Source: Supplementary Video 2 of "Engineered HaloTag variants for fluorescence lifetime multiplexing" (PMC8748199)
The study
The authors engineer variants of the self-labelling protein HaloTag7 that change the brightness and fluorescence lifetime of a bound rhodamine dye, and use them for live imaging in one spectral channel, including cell cycle sensors.

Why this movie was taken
It is a test of LT-Fucci(SA), one of three versions of the sensor. Live human U-2 OS cells stably express two fusions: HaloTag7 with a geminin fragment (hGem 1-110) and HaloTag9 with a Cdt fragment (hCdt 30-120), both degraded in a cell-cycle-dependent way. Both bind the same dye, MaP618-CA (1 µM, left in the medium). Colour is the average photon arrival time per pixel (FastFLIM): orange is long (about 3.7 ns, HaloTag9-hCdt, designed to mark G1), green is short (about 3.1 ns, HaloTag7-hGem, designed for S/G2/M); intermediate colours mean a mixture. Single panel, one frame every 12 min, clock 0 to 1428 min. Scale bar 50 µm.

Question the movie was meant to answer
Does the lifetime colour of individual nuclei change over about a day, and how does any change relate to cell division?

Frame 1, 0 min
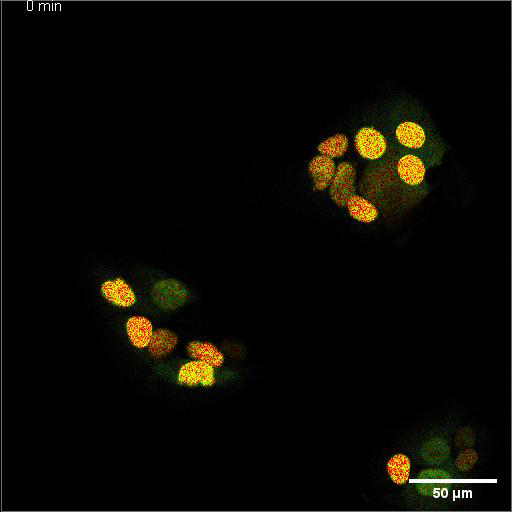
These human U-2 OS cells carry two reporters whose levels are set by the cell cycle's own ubiquitin ligases. From other work, APC/C-Cdh1 destroys the geminin fragment from late mitosis through G1, whereas SCF-Skp2 targets the Cdt fragment in S and G2. HaloTag9-hCdt should therefore build up in G1 and HaloTag7-hGem after S-phase entry, with overlap around the G1/S transition. Both tags bind the same dye, so lifetime reports the balance between them, while brightness reflects how much labelled protein each cell holds. The experiment asks whether that balance shifts within a nucleus and resets at division.

At the start, the three small colonies are unsynchronised, and even neighbours differ. Many nuclei are dominated by long-lifetime hCdt, as expected in G1. Several bright ones, including three large round nuclei in the upper colony, have intermediate lifetimes, so they probably hold both reporters and may be near G1/S. A few dim nuclei in the other two colonies have the short lifetime of hGem, consistent with S or G2. The faint short-lifetime signal in some cytoplasm may be hGem outside the nucleus or unbound dye. No division figure is evident, and one frame cannot confirm any phase; following nuclei through mitosis will test these assignments.

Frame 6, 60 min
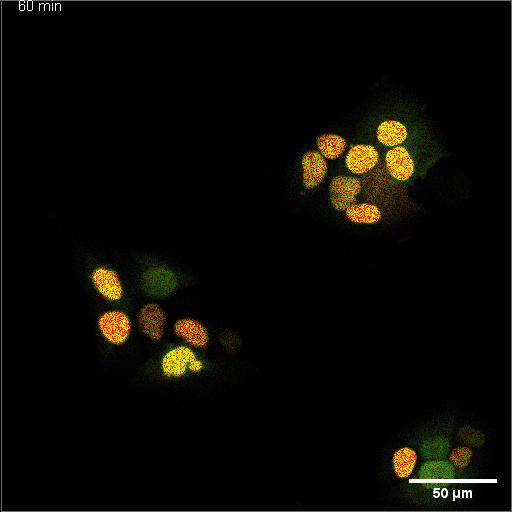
No cell divides in this hour, and most nuclei keep their reporter balance. Each colony keeps its nuclei, and none shows the rounding and dispersal of reporter expected at mitosis. An hour is short compared with G1 or S phase, so this stability fits reporter levels that change slowly between ligase switches.

The clearest candidate for progression is the dim short-lifetime nucleus in the left-hand colony, which loses some of its remaining long-lifetime contribution. If real, that probably means SCF-Skp2 is removing residual hCdt during S phase, though it is faint enough for photon noise to contribute.

The bright nucleus at the bottom of the same colony develops a distinct small lobe while staying intermediate in lifetime. The lobe remains attached and is far smaller than the main body, so this is nuclear reshaping or rotation, not division; misshapen nuclei are common in chromosomally unstable U-2 OS cells. Neighbouring nuclei shift and turn as these motile cells rearrange, without a matching lifetime change.

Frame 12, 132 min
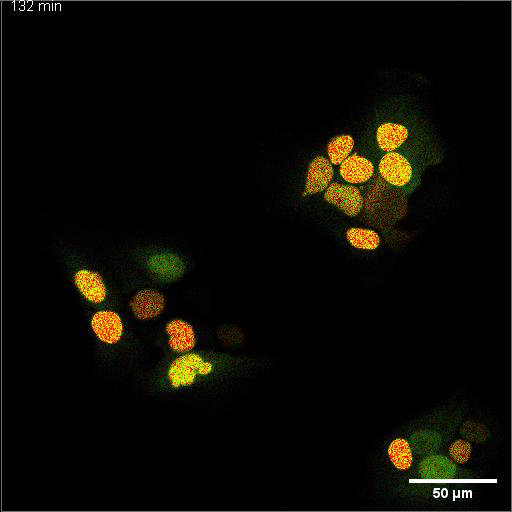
The cells keep moving while their reporter balance largely holds, so this is still a stretch of interphase between ligase switches. No nucleus disperses its reporter or splits into daughters over these 72 minutes. The short-lifetime, hGem-dominated nuclei stay that way, as expected if APC/C-Cdh1 remains off in S or G2. The smallest nucleus of the lower colony looks a little less hCdt-dominated, possibly an early rise in hGem, but it is too slight to call.

The intermediate-lifetime nucleus in the left colony becomes more lobulated, with extra bulges on its far side. Its earlier lobe stays attached with the same lifetime, supporting nuclear deformation rather than division. An hCdt-rich neighbour becomes indented, so nuclei can deform without switching reporters, probably through cytoskeletal forces or crowding.

In the upper colony, the lowest nucleus moves roughly 15 µm away from its neighbour, and the leftmost comes to meet a tiny labelled body, perhaps a micronucleus or bleb.

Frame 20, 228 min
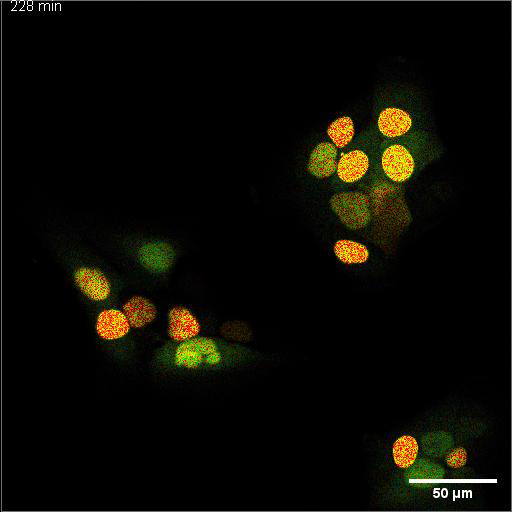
Several cells are now changing their reporter balance without dividing, probably as they pass from G1 into S phase. In the upper colony, the leftmost nucleus and the one below it lose long-lifetime signal steadily and become more hGem-like. Both also dim, which argues that hCdt is being destroyed: hGem accumulating on top of stable hCdt should have made them brighter. SCF-Skp2, known to target this Cdt fragment after S-phase entry (PMC10958192), is the likely cause, though a change in focus could add to the dimming.

In the left colony, the lobulated nucleus shifts the same way while its lobes stay together, and the uppermost hCdt-rich nucleus dims, with at most a weak lifetime shift. In the lower colony, the faintest nucleus, furthest up in that colony, goes from mixed to hGem-like as it dims, fitting the same loss in a cell that holds little reporter. Neighbours of these cells keep their balance, so each cell runs its own clock; a dye or medium effect should have moved them all together.

The smallest nucleus of the lower colony remains hCdt-dominated, so the possible early hGem rise noted earlier is not supported.

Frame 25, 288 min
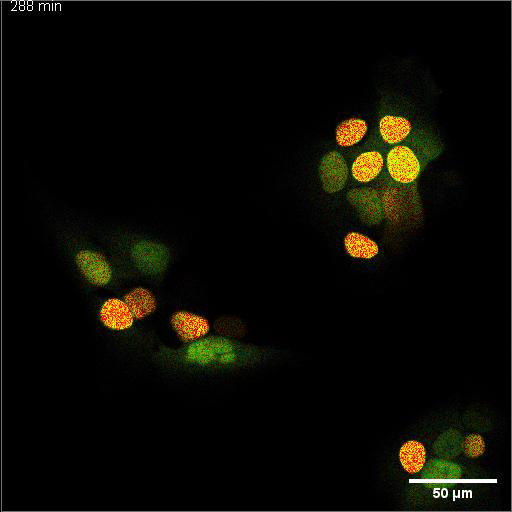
The cells that had begun losing hCdt continue in the same direction, each at its own pace and still without dividing. The lobulated nucleus of the left colony is furthest along: it passes gradually from a mixture to hGem-dominated, its lobes still joined. The uppermost hCdt-rich nucleus of that colony, only a weak candidate before, now clearly shortens in lifetime and dims. In the upper colony, the leftmost nucleus and the one below it keep dimming as their lifetime shortens. A fall spread over hours fits continuing hCdt destruction, probably by SCF-Skp2 in S phase, rather than an abrupt mitotic reset.

The lowest nucleus of the lower colony brightens while keeping its short lifetime, probably because hGem is accumulating with APC/C-Cdh1 off, though focus may contribute.

Of the three bright intermediate nuclei of the upper colony, the one at the right edge starts a very slow shift toward hGem without dimming, as expected if hGem begins to rise while hCdt is still plentiful. The other two hold their mixture, so an intermediate lifetime can persist for hours and does not by itself mean that S phase is near.

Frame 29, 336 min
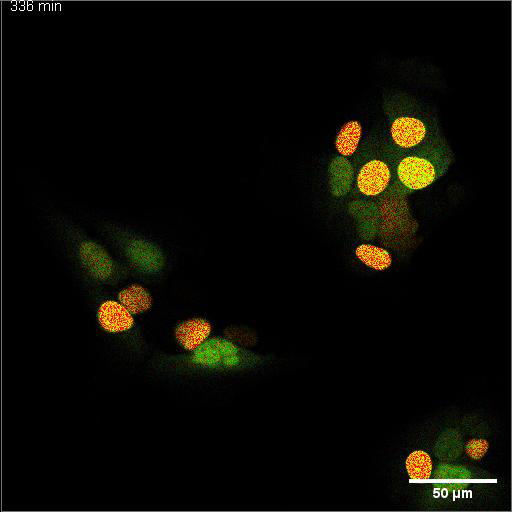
The cells that had been losing hCdt are finishing that phase, still without dividing. The uppermost nucleus of the left colony drops furthest, dimming steadily while its lifetime shortens, so most of its bright hCdt has gone. The two equivalent nuclei of the upper colony dim further and are now mostly hGem-like. Loss spread over hours continues to fit SCF-Skp2 activity in S phase.

The right-edge member of the three bright mixed nuclei continues its modest shift toward hGem while staying bright. That differs from its dimming neighbours: hGem is probably rising while hCdt is still plentiful, as expected around G1/S. The other two show no clear shift.

The short-lifetime nucleus of the left colony brightens slightly, perhaps from hGem accumulation or focus. The lobulated nucleus stays hGem-dominated and lobed, and its indented hCdt-rich neighbour rounds up without changing lifetime, again separating nuclear shape from reporter switching.

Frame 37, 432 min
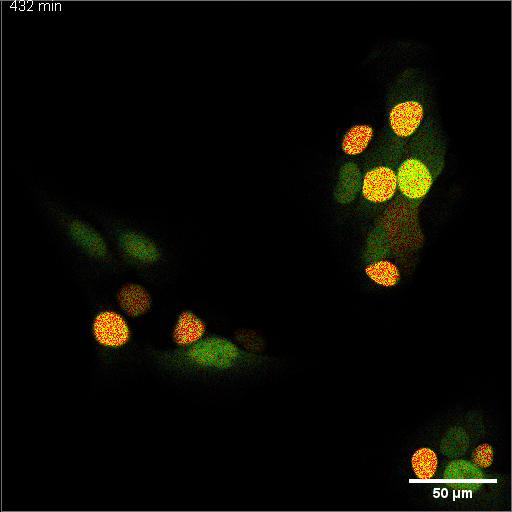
The nucleus at the right edge of the upper colony keeps progressing toward hGem while staying bright. Its shift is gradual and continues in the same direction, which strengthens the reading that hGem is accumulating as the cell moves through G1/S. Because it has not dimmed like the earlier switchers, hGem gain may be offsetting any hCdt loss. The other two bright nuclei keep their mixture, despite one being pressed against it, so contact does not synchronise them.

In the left colony, the uppermost nucleus loses its residual long-lifetime contribution and now matches its hGem-dominated neighbour, completing its switch without dividing. The lobulated nucleus keeps its short lifetime and its grooves through the interval. At 432 min its grooves blur while it and the round hCdt-rich nucleus both dim without a lifetime change. A small focus shift explains this better than nuclear reshaping or S-phase entry.

The smallest nucleus of the lower colony dims and recovers, probably through focus. No cell divides.

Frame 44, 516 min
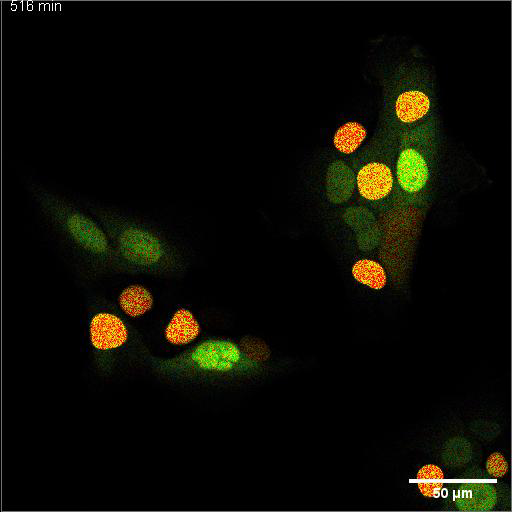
The bright nucleus at the right edge of the upper colony completes its passage from mixed to hGem-dominated, without dividing. Its lifetime shortens steadily over the interval while it stays bright. Because hGem alone cannot erase the long-lifetime contribution so fully without a large gain in brightness, hCdt is probably being destroyed while hGem accumulates, as expected when SCF-Skp2 is active and APC/C-Cdh1 is off in S phase. The adjacent bright mixed nuclei hold their balance.

The lobulated nucleus of the left colony brightens while its lifetime stays short, consistent with continued hGem accumulation. Its bulges and grooves persist, and its lobes share one lifetime and stay joined, so this is nuclear deformation, not division.

The round hCdt-rich nucleus of that colony regains brightness, supporting focus over hCdt loss. No cell enters visible mitosis.

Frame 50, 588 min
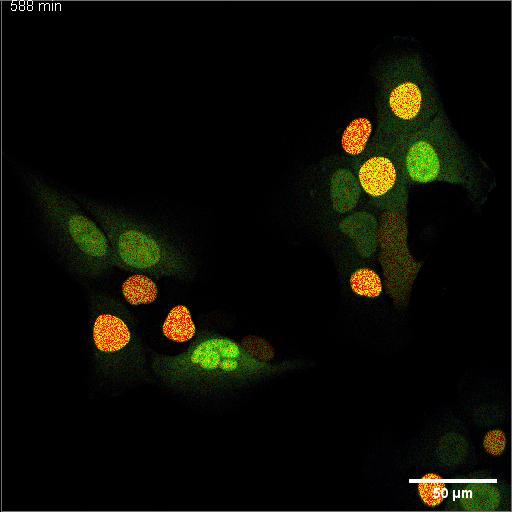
The nucleus at the right edge of the upper colony now dims steadily while its lifetime shortens a little further. hCdt loss is therefore probably outpacing hGem gain, as SCF-Skp2 clears the remaining hCdt in S phase, although the cell is also changing shape and focus could contribute. The two mixed nuclei beside it, stable until now, drift modestly toward hGem while staying bright. They may be starting the same G1/S passage several hours later, with hGem rising before much hCdt is lost.

The right-edge cell pushes out a ruffled protrusion, and a smoothly curved dark gap opens between it and the diffuse, hCdt-like cell below, which narrows and becomes concave. Retraction between adhesion sites or an unlabelled neighbour pressing in could explain this.

The lobulated nucleus of the left colony deepens its grooves, so one small lobe looks almost separate. All lobes remain hGem-dominated and the reporter does not disperse, arguing against mitosis. No cell divides.

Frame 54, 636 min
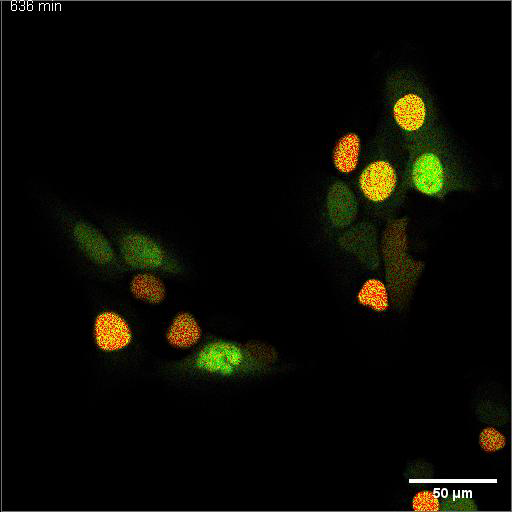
The middle hGem-dominated cell of the lower colony enters mitosis, the first to do so here. Its hGem is concentrated in the nucleus at 600 min, but by 612 min fills a smooth, retracted cell, so the nuclear envelope has probably broken down within 12 minutes. By 624 min the cell is smaller and rounded, and it stays so to 636 min as its signal weakens. Loss of nuclear confinement while hGem is still present fits prometaphase or metaphase; the signal is too faint to time hGem destruction.

In the upper colony, the right-edge nucleus keeps its short lifetime and regains brightness, probably because hGem keeps accumulating while APC/C-Cdh1 stays off. This weakens my 588 min inference that hCdt loss was outpacing hGem gain. Its two mixed neighbours show no clear further drift.

At 636 min both hCdt-rich and hGem-dominated nuclei of the left colony dim together with their lifetimes unchanged, so a focus shift is likelier than simultaneous degradation in cells at different phases. The lobulated nucleus there remains hGem-dominated and undivided.

The diffuse hCdt-like cell briefly narrows to a waist, then widens again, so it does not divide.

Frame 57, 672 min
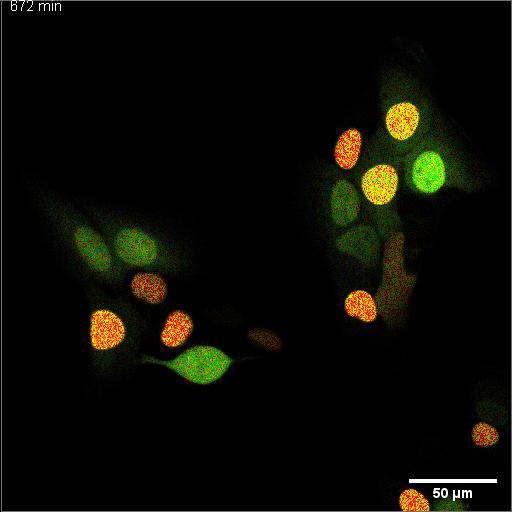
The lobulated cell of the left colony enters mitosis, the second cell to do so here. Its hGem stays confined to the grooved nucleus until 648 min, then by 660 min fills the whole cell, so the nuclear envelope has probably broken down within 12 minutes. By 672 min the cell has drawn in to a compact spindle shape with thin tails, probably retraction fibres left as its adhesions are dismantled; that retraction also parts it from its dim hCdt-rich neighbour.

The lifetime stays short throughout, so hGem survives: the dimming mostly reflects dilution into the cytoplasm. That fits prometaphase or metaphase, before APC/C destroys geminin, though the chromosomes are unlabelled. Mitotic entry roughly six hours after this cell became hGem-dominated supports the S/G2 reading of that state. The earlier lobes were indeed interphase deformation.

The mitotic cell of the lower colony stays round until 648 min; by 660 min two barely detectable bodies lie on either side of its place. It has probably divided, and so abrupt a loss of signal fits hGem destruction at mitotic exit, but the remnants are too faint to read a lifetime.

Elsewhere the round hCdt-rich nucleus of the left colony regains brightness, supporting a focus shift at 636 min.

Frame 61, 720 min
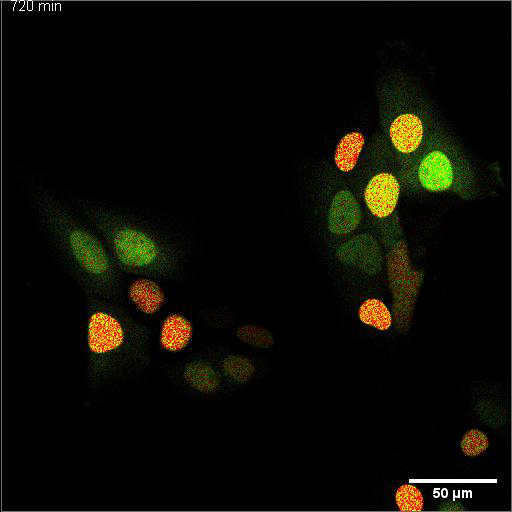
The mitotic cell of the left colony divides, and its reporter balance starts to reset. By 684 min it has rounded into a sphere still filled with hGem, so the spindle shape at 672 min was probably prometaphase, before rounding finished. By 696 min two dimmer daughters lie side by side, placing anaphase and cytokinesis within about 12 minutes.

The daughters flatten from 708 min and their reporter becomes nuclear again, so nuclear envelopes and import have probably been restored. Concentrating the protein in nuclei should brighten them, yet both keep dimming while their lifetime lengthens to a mixture. This argues for hGem destruction, probably by APC/C, unmasking residual or newly made hCdt; flattening may add to the dimming. The similar shift in both sisters fits a shared mitotic exit, and contrasts with the hours-long hCdt loss seen earlier.

Undivided cells keep their balance. The right-edge cell of the upper colony ruffles at its outer tip while remaining hGem-dominated.

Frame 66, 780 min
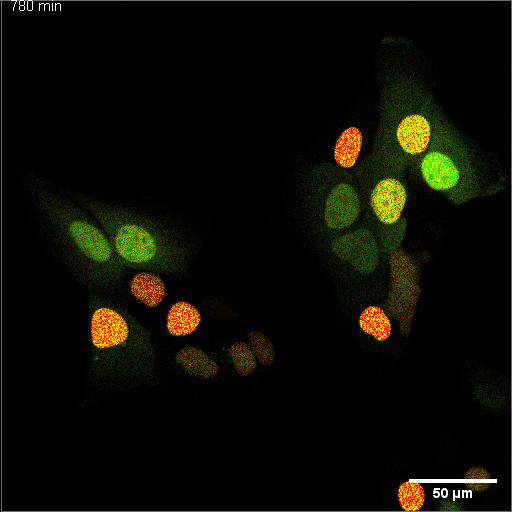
The two daughters in the left colony continue their mitotic reset, shifting further from an hGem-containing mixture toward hCdt over the hour. The change is gradual and similar in both sisters, which supports shared early-G1 regulation: APC/C-Cdh1 is probably removing the remaining hGem while hCdt begins to accumulate. They stay dim, so little hCdt has built up yet and the longer lifetime mainly reports a changed ratio. One daughter elongates while the other moves against the dim hCdt-rich neighbour; the three remain separate nuclei.

In the upper colony, the two bright mixed nuclei shift toward hGem, the lower one more clearly, and stay bright. This revives the G1/S interpretation left unproven at 636 min, with hGem probably rising before much hCdt is lost. The right-edge nucleus beside them stays hGem-dominated.

The smallest nucleus of the lower colony migrates about 20 µm toward its bright hCdt-rich neighbour and dims. hCdt loss is possible, but focus changes during migration could also explain it. No new mitosis appears.

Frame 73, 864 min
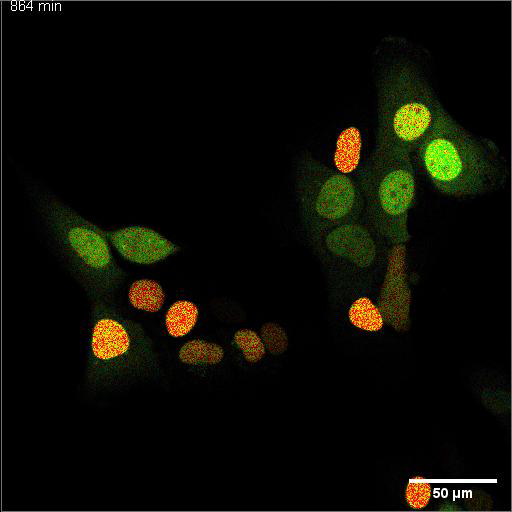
A second cell of the left colony enters mitosis: the brighter of its two upper hGem-dominated cells. Its hGem is still nuclear at 828 min and fills the whole cell by 840 min, so the nuclear envelope has probably broken down within 12 minutes. By 864 min the cell has retracted to a compact spindle with pointed ends, repeating the lobulated cell's sequence. Its lifetime stays short, so geminin destruction has not clearly begun; prometaphase is likely. Its hGem-dominated neighbour stays in interphase.

In the upper colony, the lower of the two mixed nuclei becomes hGem-dominated over about an hour while dimming steadily. That supports net hCdt destruction, probably by SCF-Skp2 after S-phase entry. The upper one shifts more slowly and stays bright, and the right-edge nucleus holds steady, so focus alone is an unlikely explanation.

The lobulated cell's daughters now brighten as their lifetime lengthens, one more than the other, which is better evidence that hCdt is accumulating in G1.

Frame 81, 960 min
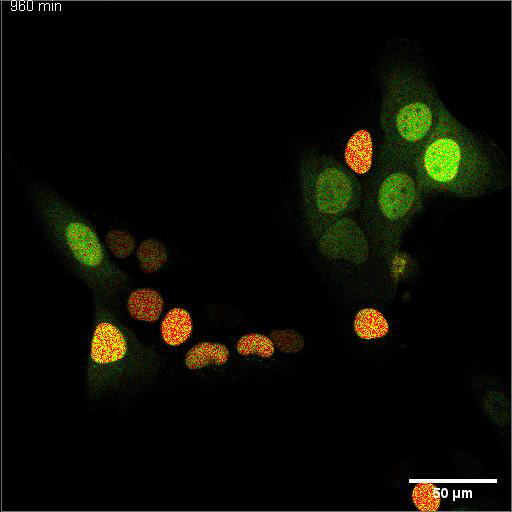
The second mitotic cell of the left colony completes division, and its reporter balance resets faster than the lobulated cell's did. At 876 min it is a furrowed, two-lobed body still filled with hGem, probably in cytokinesis. By 888 min two much dimmer daughters lie apart, long-lifetime signal already gathering at their centres within shorter-lifetime cytoplasm, and by 900 min both nuclei have the long lifetime of hCdt. So abrupt a loss of both brightness and short-lifetime signal fits APC/C destroying hGem at mitotic exit, exposing residual hCdt. Both daughters then brighten modestly, as expected if hCdt accumulates in G1. The older sister pair brightens further and becomes indented, supporting the same course.

In the upper colony, the last of the three bright mixed nuclei becomes hGem-dominated and dims without dividing, probably through hCdt destruction in S phase. All three have now switched this way, hours apart.

The diffuse hCdt-like cell below them contracts from about 900 min, becomes spiky and collapses to a small granular remnant without leaving daughters. It is probably dying, so its shortening lifetime should not be read as cell-cycle progression.

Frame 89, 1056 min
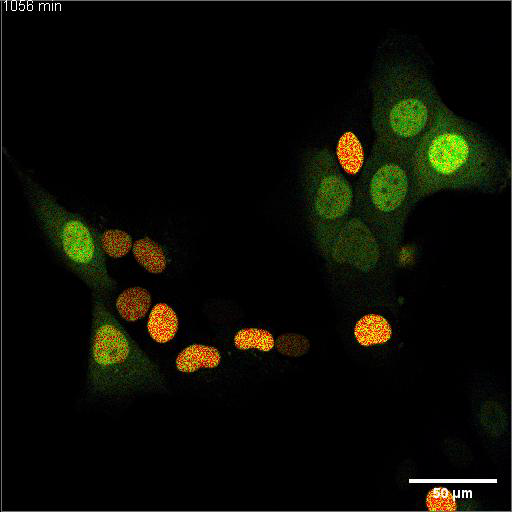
Another cell of the left colony now appears to leave G1 without dividing. The bright hCdt-rich nucleus directly below the undivided hGem-dominated cell dims gradually while its lifetime shortens to a mixture, most clearly in the last half of the interval. Its nearby hCdt-rich neighbours keep most of their signal and their long lifetime, so hCdt destruction, probably by SCF-Skp2 at S-phase entry, is likelier than a focus shift.

The daughters move the opposite way. The older sisters brighten and become more hCdt-dominated, about six hours after their division, and the younger pair brightens modestly while keeping a long lifetime. Both fit hCdt accumulation in G1 with APC/C-Cdh1 keeping hGem low.

In the upper colony, the faintest hGem-like nucleus briefly shows a deep groove, then looks less divided; its reporter stays nuclear, so this is folding or rotation. The right-edge nucleus stays bright and hGem-dominated, as expected with APC/C-Cdh1 still off. The collapsed cell remains a fading remnant, supporting death. No mitosis occurs.

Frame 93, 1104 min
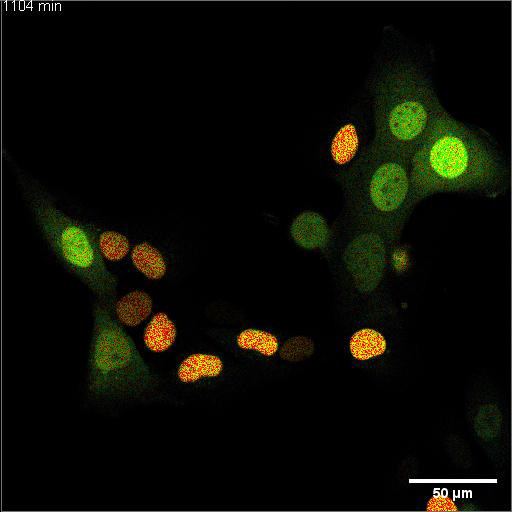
A cell in the upper colony, the leftmost hGem-dominated one, enters mitosis, the first outside the left and lower colonies. Its hGem is nuclear at 1056 min but fills the cell by 1068 min, so the nuclear envelope has probably broken down within 12 minutes. The cell then withdraws from its neighbours, leaving a faint strand that is probably a retraction fibre, and becomes a smooth sphere by 1104 min. Its uniform reporter and smooth outline differ from the spiky, granular collapse of the dying cell. The short lifetime persists, so hGem destruction is not yet evident; no daughters exist, which fits prometaphase or metaphase. This cell probably lost its hCdt around 228–336 min, some 12 hours earlier, supporting an S/G2 interval between switch and mitosis.

In the left colony, the mixed nucleus dims further and becomes more hGem-like, strengthening the case for hCdt destruction in S phase. The right-edge nucleus of the upper colony holds its hGem-dominated balance.

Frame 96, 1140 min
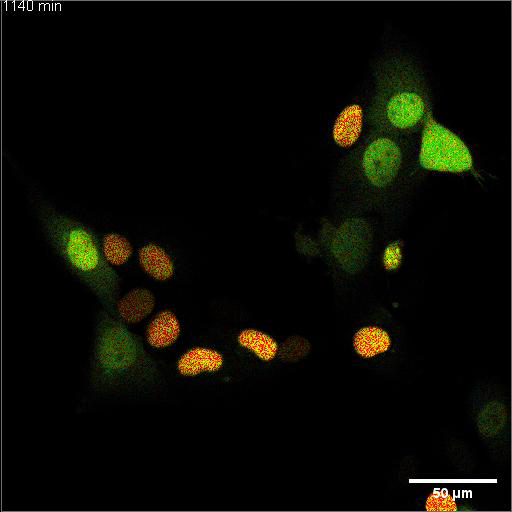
Two cells of the upper colony pass opposite ends of mitosis. The leftmost cell stays a smooth, hGem-filled sphere through 1128 min, then by 1140 min two small, irregular, much dimmer bodies lie in its place, one against the faint neighbouring nucleus. They are probably its daughters, so anaphase and cytokinesis again fit within about 12 minutes. The abrupt dimming fits APC/C destroying hGem, though smaller, reshaping cells and focus could contribute; a return to hCdt is not yet clear.

The right-edge cell enters mitosis. Its hGem is concentrated in the nucleus and its cytoplasm still spread at 1128 min; by 1140 min the reporter fills a compact triangular cell trailing retraction fibres, so envelope breakdown and withdrawal overlap. Its lifetime stays short, fitting prometaphase before geminin destruction. Roughly ten hours separate its switch to hGem from mitosis, supporting S/G2.

The dead cell's remnant brightens and compacts, so it is not simply fading as I described. Other cells largely keep their balance.

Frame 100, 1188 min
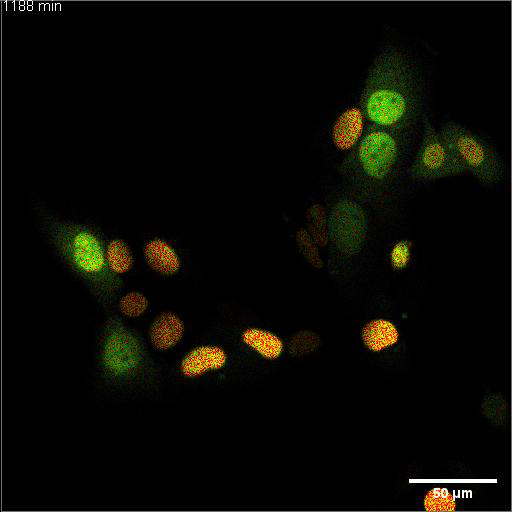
The right-edge cell of the upper colony divides and shows the reset in steps. It rounds up by 1152 min, and by 1164 min two daughters are still joined at a furrow, only modestly dimmer and still hGem-dominated, so much hGem survives into cytokinesis. By 1176 min both have flattened and rebuilt small nuclei with a mixed lifetime inside short-lifetime cytoplasm, probably through nuclear import of hCdt. By 1188 min the nuclei are more hCdt-like and the cytoplasm fades, consistent with APC/C-Cdh1 destroying hGem, though spreading adds to the dimming. The leftmost cell's two small bodies become dim nuclei with long lifetime from 1152 min, confirming them as daughters.

In the lower colony, the faint hGem-dominated cell at the field's edge enters mitosis: its hGem is nuclear at 1152 min, fills an elongated cell by 1164 min and a rounded one from 1176 min.

In the left colony, the former mixed nucleus brightens slightly while staying hGem-like. The smaller round hCdt-rich nucleus shrinks from about 18 to 13 µm between 1152 and 1176 min, growing brighter without losing its long lifetime. With no hGem and no dispersal this is not mitosis; condensation in a dying cell is likelier. Its larger neighbour dims without clear lifetime shortening.

